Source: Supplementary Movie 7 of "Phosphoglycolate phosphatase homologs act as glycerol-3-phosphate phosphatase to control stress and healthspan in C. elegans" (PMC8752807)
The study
The authors study the three worm homologs (pgph-1, pgph-2, pgph-3) of a mammalian phosphatase that can convert glycerol-3-phosphate to glycerol. They delete or overexpress these genes and test metabolism, stress responses, fat, lifespan and movement with age, on normal plates and with excess glucose.

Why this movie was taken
It is one of four representative films (Movies 5-8) of day 9 animals on agar plates with 2% glucose: a control and three separate pgph-2 overexpressing lines. This one is line oe4, made by injecting extra pgph-2 with its promoter region into wild-type worms; Movie 5 is the control. Single panel, greyscale, recorded with a worm-tracking system. No fluorescent marker is shown, and no clock or scale bar is visible in the first and last frames. The methods say worms were filmed for 30 s; whether this file is the full recording or plays in real time is not stated.

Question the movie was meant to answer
How does a day 9 pgph-2 overexpressing worm move on a high-glucose plate?

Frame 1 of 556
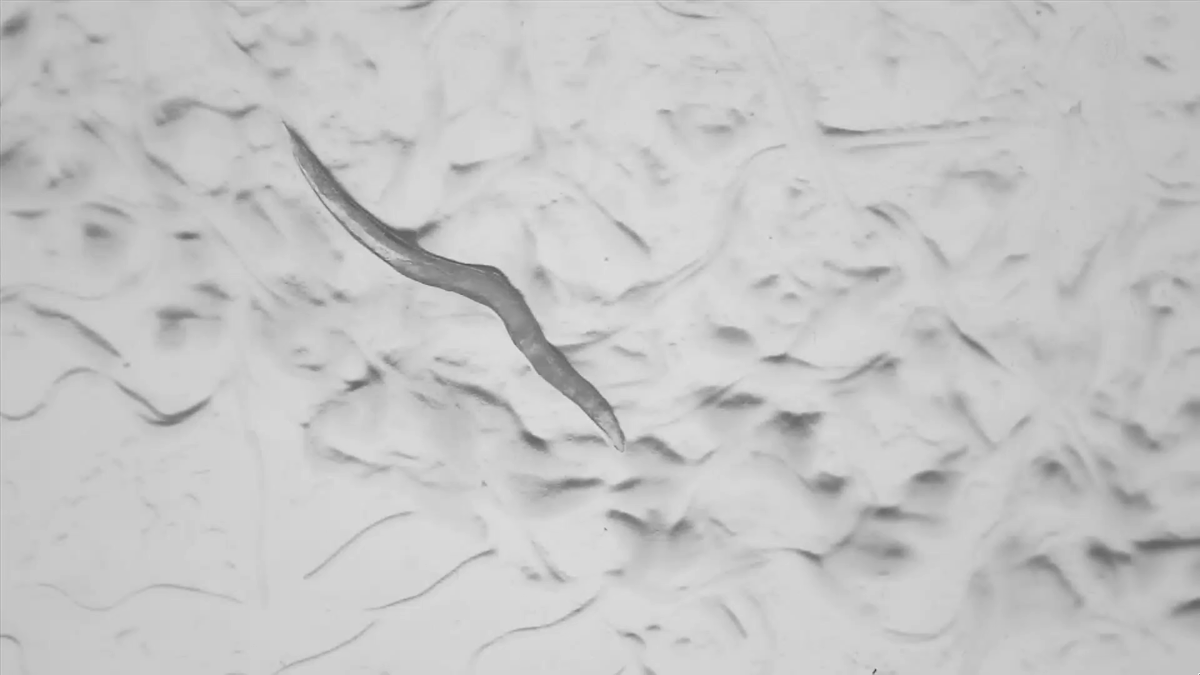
This is a day 9 adult C. elegans, past its reproductive peak and at an age when movement is usually declining. The worm crawls on its side: cholinergic motor neurons contract body-wall muscle on one side while GABAergic neurons relax the opposite side, and the alternating dorsal and ventral bends travel along the body and push against the agar. Muscle needs a steady ATP supply for this, and in other studies excess glucose shortens worm lifespan and impairs healthy ageing. The extra pgph-2 should turn more glycerol-3-phosphate into glycerol, diverting glucose carbon from fat synthesis and other fates; the movie asks how a worm carrying it moves under that load.

For now the worm holds an extended posture with a sharper bend near mid-body and only shallow curves elsewhere, so its muscles are contracting unequally on the two sides, though one frame cannot show whether the wave is moving. The finely tapered end is probably the tail and the blunter, paler-tipped end the head, where the pharynx lies ahead of the darker, granule-filled intestine. Wavy grooves across the surface record earlier crawling, by this worm or others. Neither speed nor any benefit of pgph-2 can be judged yet.

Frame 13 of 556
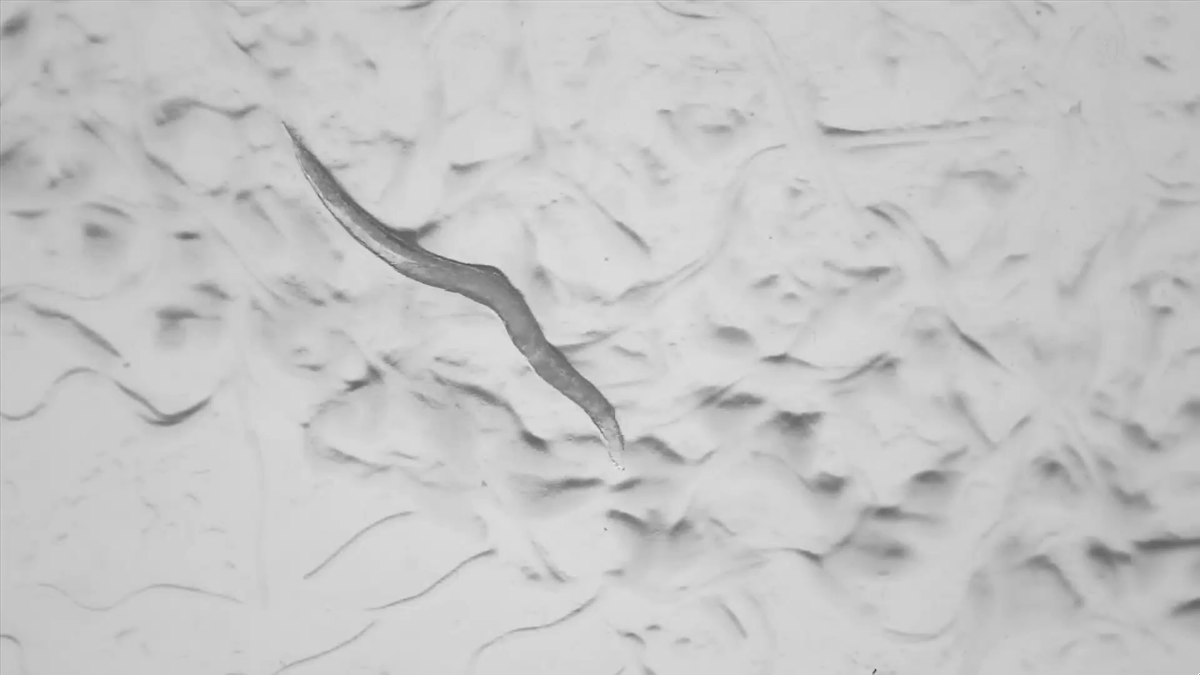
The worm probes with its head while its trunk creeps forward almost imperceptibly. The pale tip swings round toward the concave side and reaches a little further ahead, sharpening the bend just behind it. The trunk's bends keep their places on the agar, but the texture inside the mid-trunk already slides headward by roughly 1% of body length. The head's larger swing supports calling the blunt, pale end the head. In *C. elegans*, head and neck muscles receive input from nerve-ring motor neurons such as RMD and SMD, so the head can forage or steer separately from the ventral-cord circuit that drives crawling.

The longer pale region probably means that the head is stretching forward or is tilting into clearer view, since a fixed pharynx would not grow this quickly. The new bend could be the start of a forward wave, but it has not yet travelled down the body. Video compression holds much of the picture nearly frozen here, so the trunk may be moving more than it appears and its quietness says nothing about decline. Head muscles and their nerves clearly still work at day 9.

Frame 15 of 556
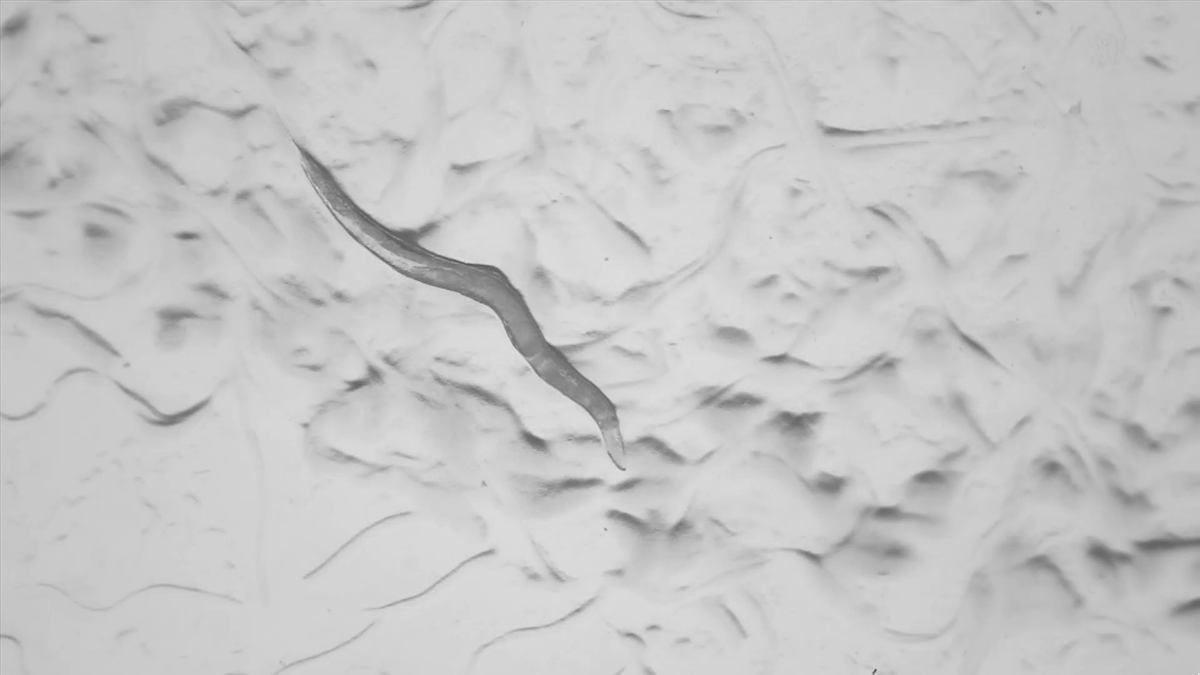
The worm's trunk and rear advance along the line of the body, so the trunk takes part in the movement as well as the head. Trunk texture moves headward by about 1.5% of body length, while the head tip stays almost where it was. The mid-body bend keeps its place on the agar. That is what forward crawling predicts: the agar resists sideways slip, so each segment passes through the same bend and the tail follows the path already taken. In *C. elegans*, B-type motor neurons of the ventral cord drive this head-to-tail sequence.

The head reached ahead earlier, so the trunk and tail may simply be catching up. The movement appears in a single frame when the compressed picture is refreshed, so it is probably travel accumulated over the previous dozen frames and its speed cannot be read. A brief shortening of the body remains possible until the head advances too.

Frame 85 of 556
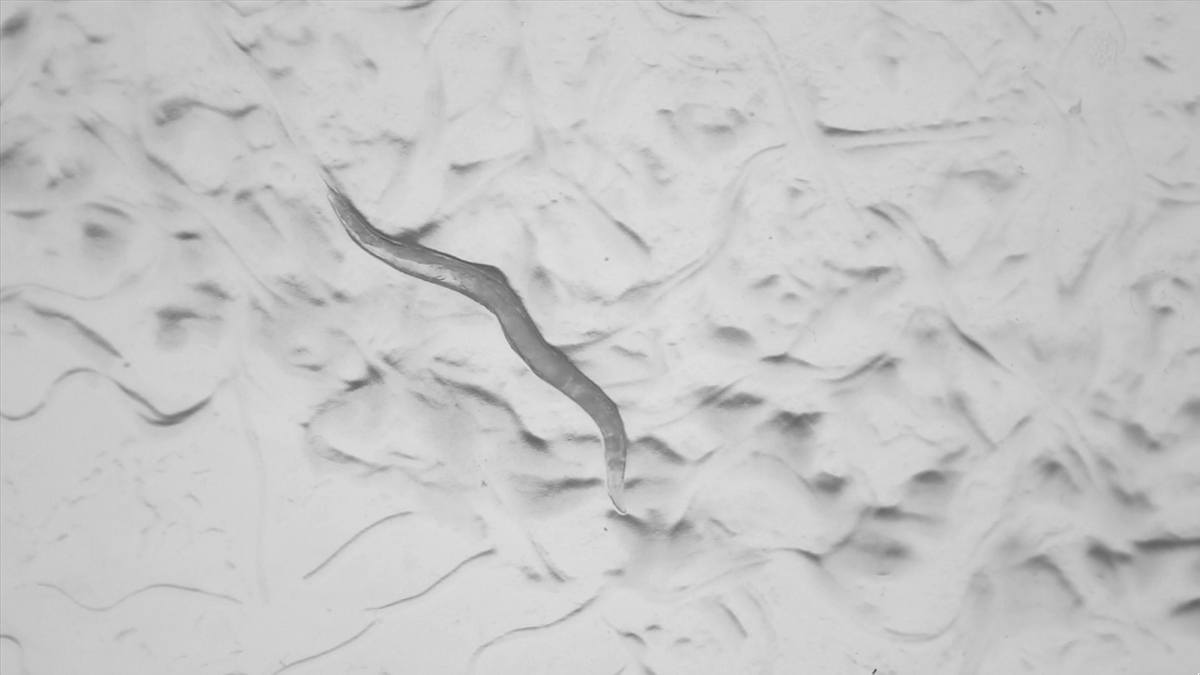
The worm is now clearly crawling forward: head and tail each advance by about a tenth of body length, so the brief shortening I left open earlier no longer explains the movement. After a small delay the advance is gradual. The mid-body bend stays at the same spot on the agar while the trunk slides through it, so relative to the body it is moving tailward. This is a propagating muscle wave, not a fixed kink in the body.

The head swings to one side and then curls back at its tip as it advances, and the neck behind it follows round a new bend. Head steering is probably setting the path, with stretch feedback between neighbouring B-type motor neurons passing the bend backward, as shown in other *C. elegans* work.

Nerve and muscle are therefore coordinated along the whole body at day 9 on glucose. The pace looks modest, but without confirmed timing or the control it cannot be attributed to age, glucose or pgph-2.

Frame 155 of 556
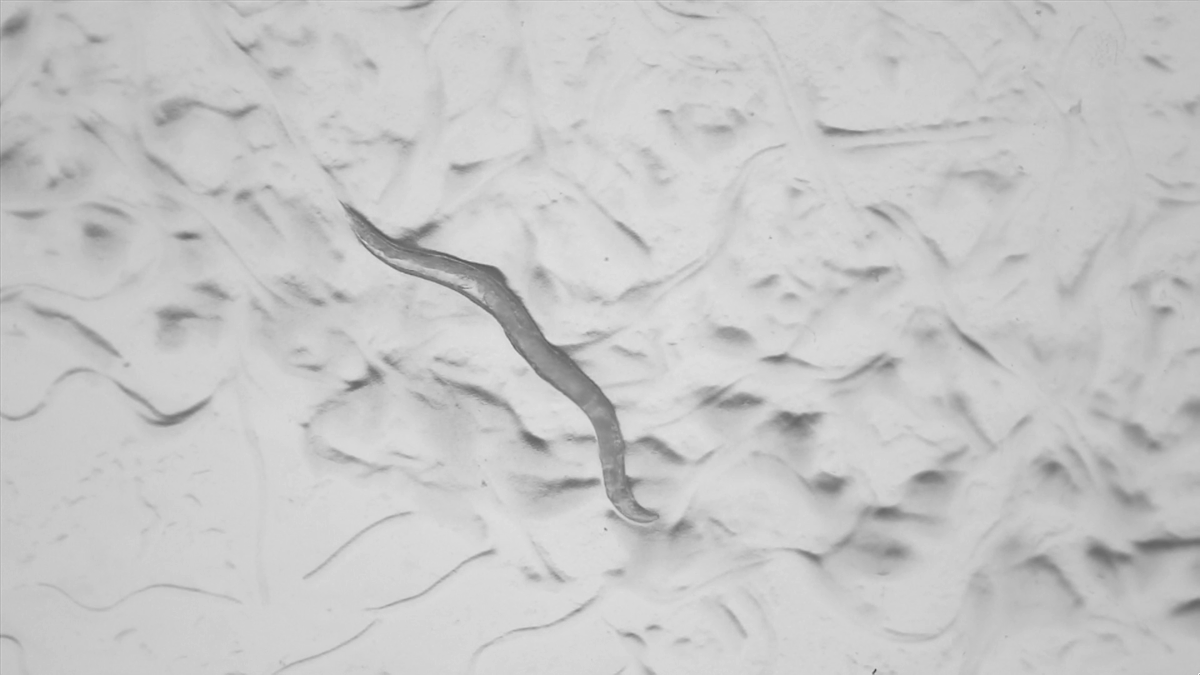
The worm keeps crawling forward, but more slowly, while its head does the most active movement. The trunk advances by roughly 5-6% of body length, a little faster in the first half, and again feeds through the mid-body bend without shifting it on the agar. The forward circuit is still running, with little sideways slip behind the neck.

The head tip flexes to the same side about three times, partly straightening between flexions, and ends strongly flexed. Head motor neurons are probably driving alternating contraction and relaxation of the neck muscles, as in foraging movements. The final flexion opposes the bend in the neck, so it could seed the next body wave, although it has not yet travelled backward.

The repeated flexing shows that head muscles can still cycle. The slow advance may therefore reflect weak forward drive or feeding-like dwelling rather than failing muscle; without the control, pgph-2's contribution remains unknown.

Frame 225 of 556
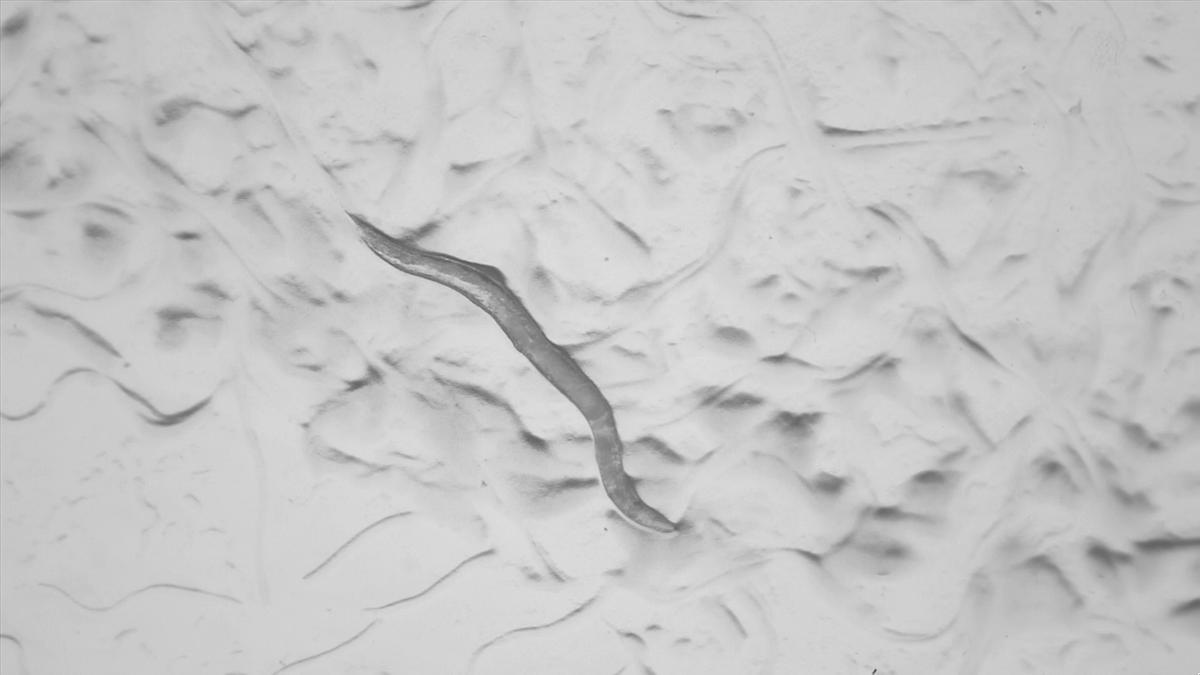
The worm's forward drive is weakening while its head keeps working. The trunk creeps forward by about 3-4% of body length, roughly two-thirds of the advance over the previous, equally long interval, and nearly all of this comes before frame 210; after that it almost stops. The trunk still slides through bends that hold their place on the agar. The head tip meanwhile curls and straightens at least twice more, always toward the same side, and ends nearly straight and further ahead; part of its extra reach is therefore uncurling rather than travel.

The bend begun by that curl now lies a little further behind the tip, because the head has moved past it. This supports the idea that head flexion seeds the body wave, which the trunk is passing on only slowly.

In other *C. elegans* studies, dwelling worms combine an active head with little travel, so this is probably a low-drive behavioural state. Age-related weakening of trunk muscle or of its motor input remains possible, and pgph-2's role cannot be separated here.

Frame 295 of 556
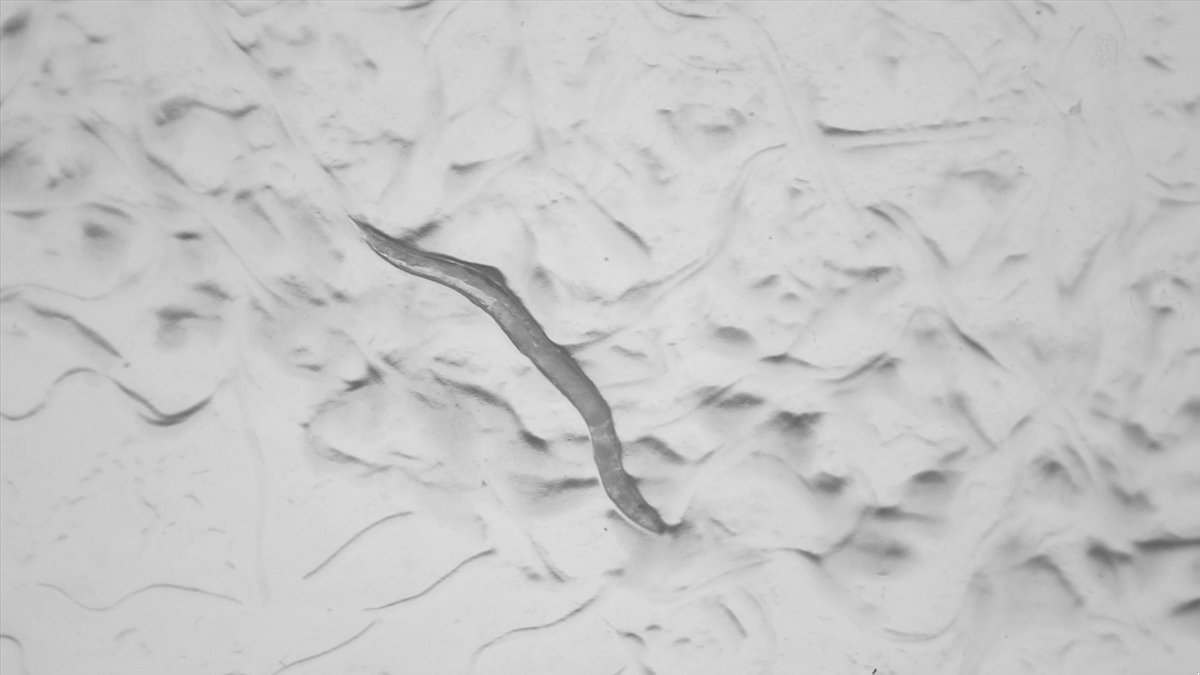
The worm has almost stopped travelling, while its head still bends and now draws back. The trunk gains only about 1% of body length, roughly half of it in the last ten frames, and its bends barely change. The head tip first curls toward its usual side, then uncurls and swings slightly the other way, so the one-sided flexing I described earlier does not last. It ends a few percent of body length behind its furthest reach.

This is not a reversal, because neither trunk nor tail backs up. A pale band about 30% of body length behind the nose even edges forward as the tip withdraws, so the head region itself looks shorter and its outline bumpier. That band lies too far back to be the end of the pharynx, which in a young adult is about 130 µm long (PMC4856095) in a worm of about 1 mm; it probably belongs to the intestine or gonad. Neck muscles on both sides may be contracting together, or, since the tip ends at a dark dimple, the nose may be tilting into the agar.

Active head muscles with a nearly still trunk fit a pause or dwelling better than general paralysis. Weak trunk drive remains possible, and pgph-2's effect cannot be isolated without the control.

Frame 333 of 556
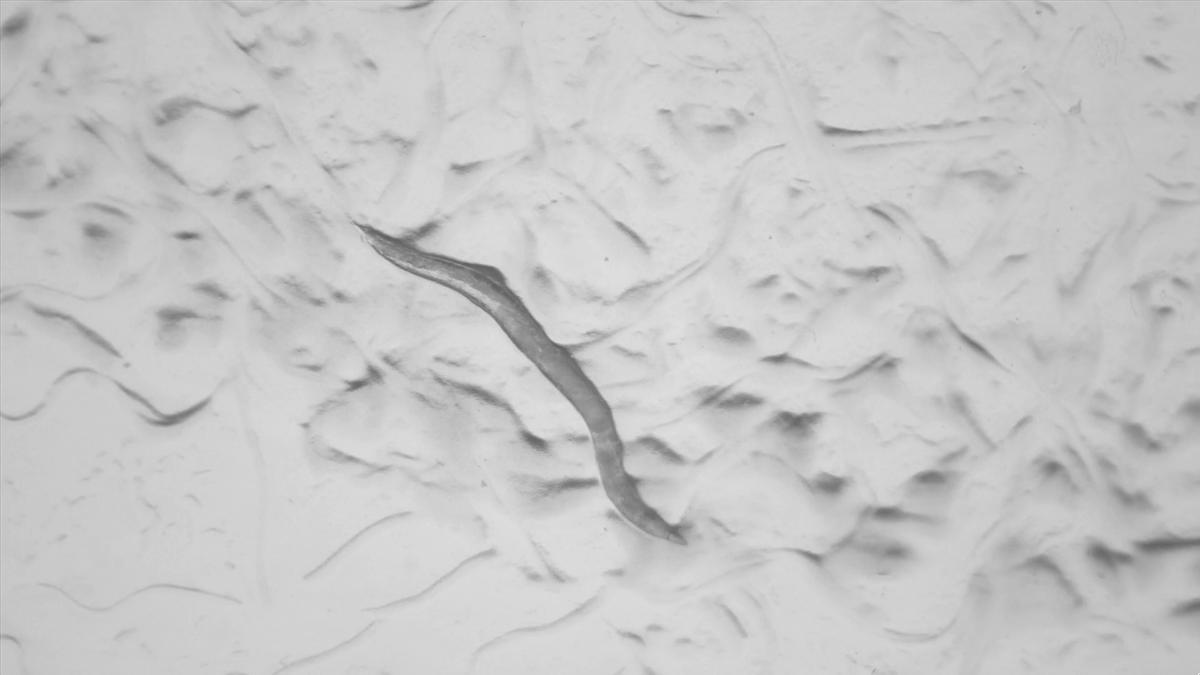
The worm re-extends its head and resumes a slow forward creep, which soon stops again. Early in the interval the blunted nose reappears as a pointed tip bent to one side. It then straightens and finally swings the opposite way, in line with the neck bend, ending about 5% of body length further ahead. Most of that extra reach comes abruptly and exceeds the trunk's advance, so the earlier shortening was temporary, probably neck-muscle contraction or a nose tilted into the agar.

The trunk and its pale anterior band advance by about 2% of body length, more than the previous gain, nearly all by about frame 315, while the mid-body bend stays in place. The trunk is then almost still, or slips back very slightly, to the end of the interval. The near-stop was therefore a pause, not a permanent loss of trunk movement, and another pause follows it. Alternating neck contractions again accompany weak forward drive, which fits dwelling. Age-limited drive remains possible, and pgph-2's contribution is still unresolved.

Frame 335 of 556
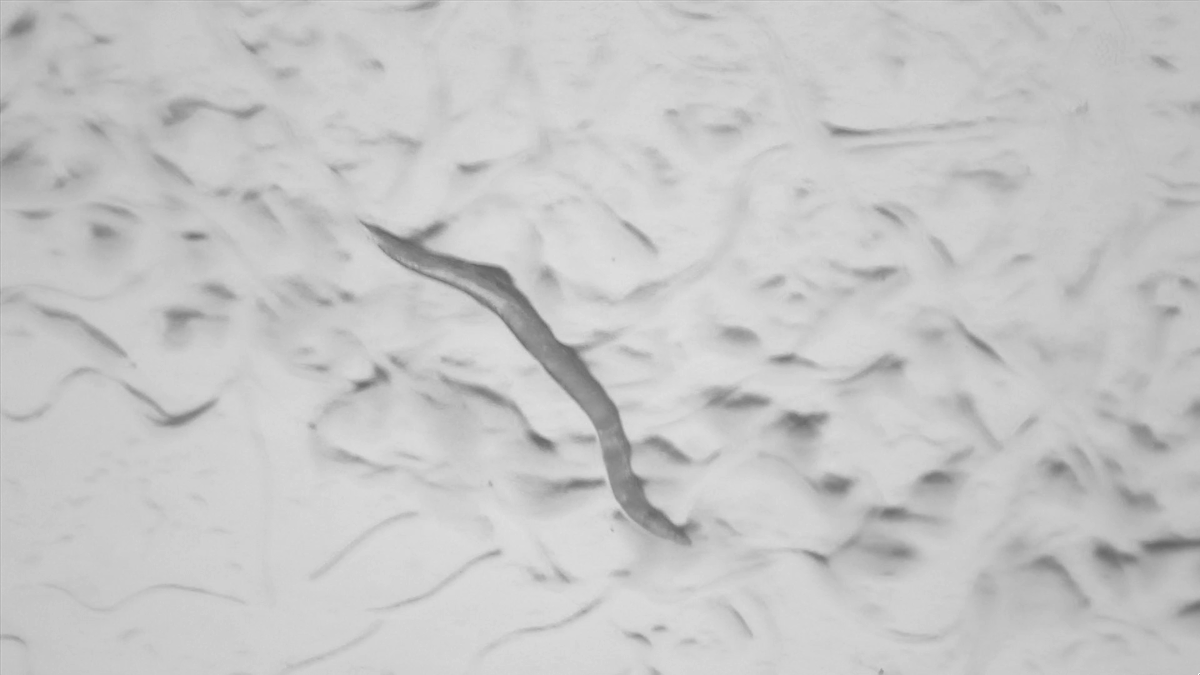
The worm does not visibly crawl or bend over these two frames. Its head, trunk bends and tail keep their places relative to the neighbouring grooves in the agar, and worm and grooves shift together by the same small amount. That shared shift, with a loss of fine surface detail, points to a camera or plate movement with a focus change, so it should not be counted as locomotion.

The head stays extended and swung in line with the neck bend, so the neck muscles have neither relaxed out of this posture nor started a new flexion. The interval is too short to tell whether the slow creep has paused again, and it adds nothing for or against dwelling, age-limited drive or an effect of pgph-2. If the plate was jolted, the worm shows no immediate withdrawal, but two frames are probably too few to test its touch response.

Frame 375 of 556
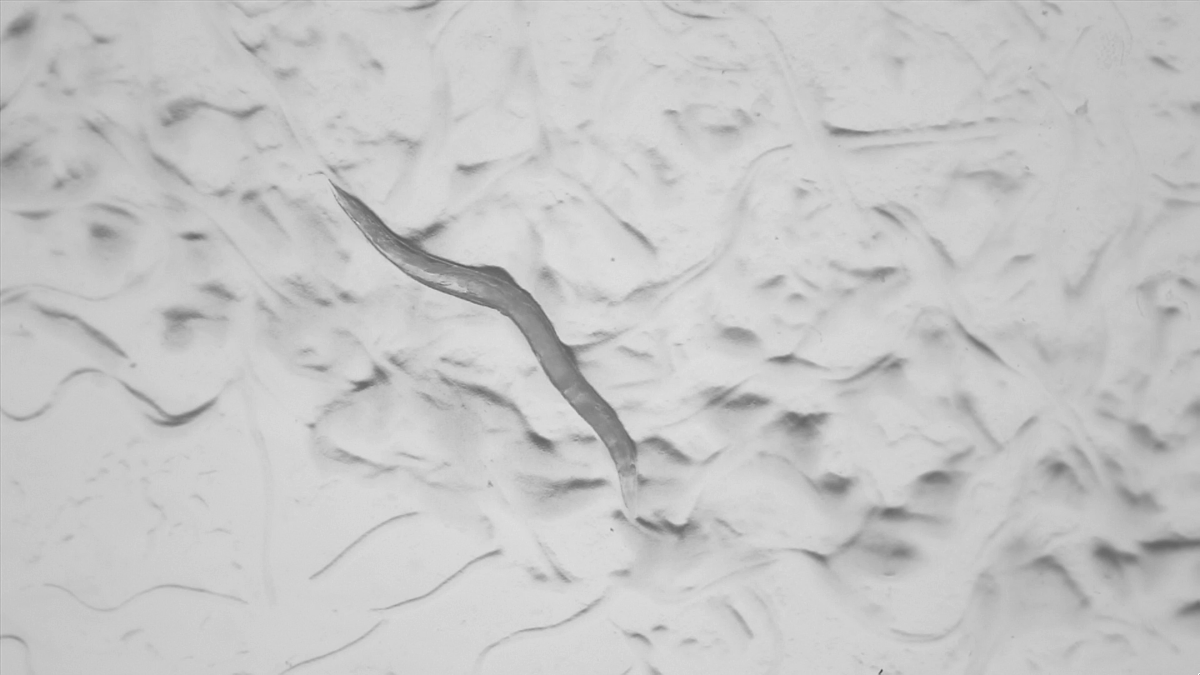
The worm has reversed. The tail now leads, sliding back by about a tenth of body length, while the pale band in the front third of the trunk shifts tailward by a similar amount and the head withdraws along its own curve, straightening as it goes. The mid-body bend holds its place on the agar, so relative to the body the bends now travel from tail to head. In *C. elegans*, backward command neurons such as AVA drive A-type motor neurons to produce this reverse wave.

The retreat starts within a few frames, peaks at about three times the average speed of the early forward crawl, then roughly halves. It covers more ground than that crawl in little over half as many frames. Trunk muscle can therefore still work faster than the recent creep, which favours low forward drive over muscle failure.

The worm was nearly still when the image shifted, and backing begins almost at once, so this is probably a tap response to a plate jolt. In adults, taps excite touch neurons that act through AVD and AVA, and most evoke reversals (PMC3750945). A spontaneous reversal that happened to coincide cannot be excluded, and a link to pgph-2 cannot be inferred.

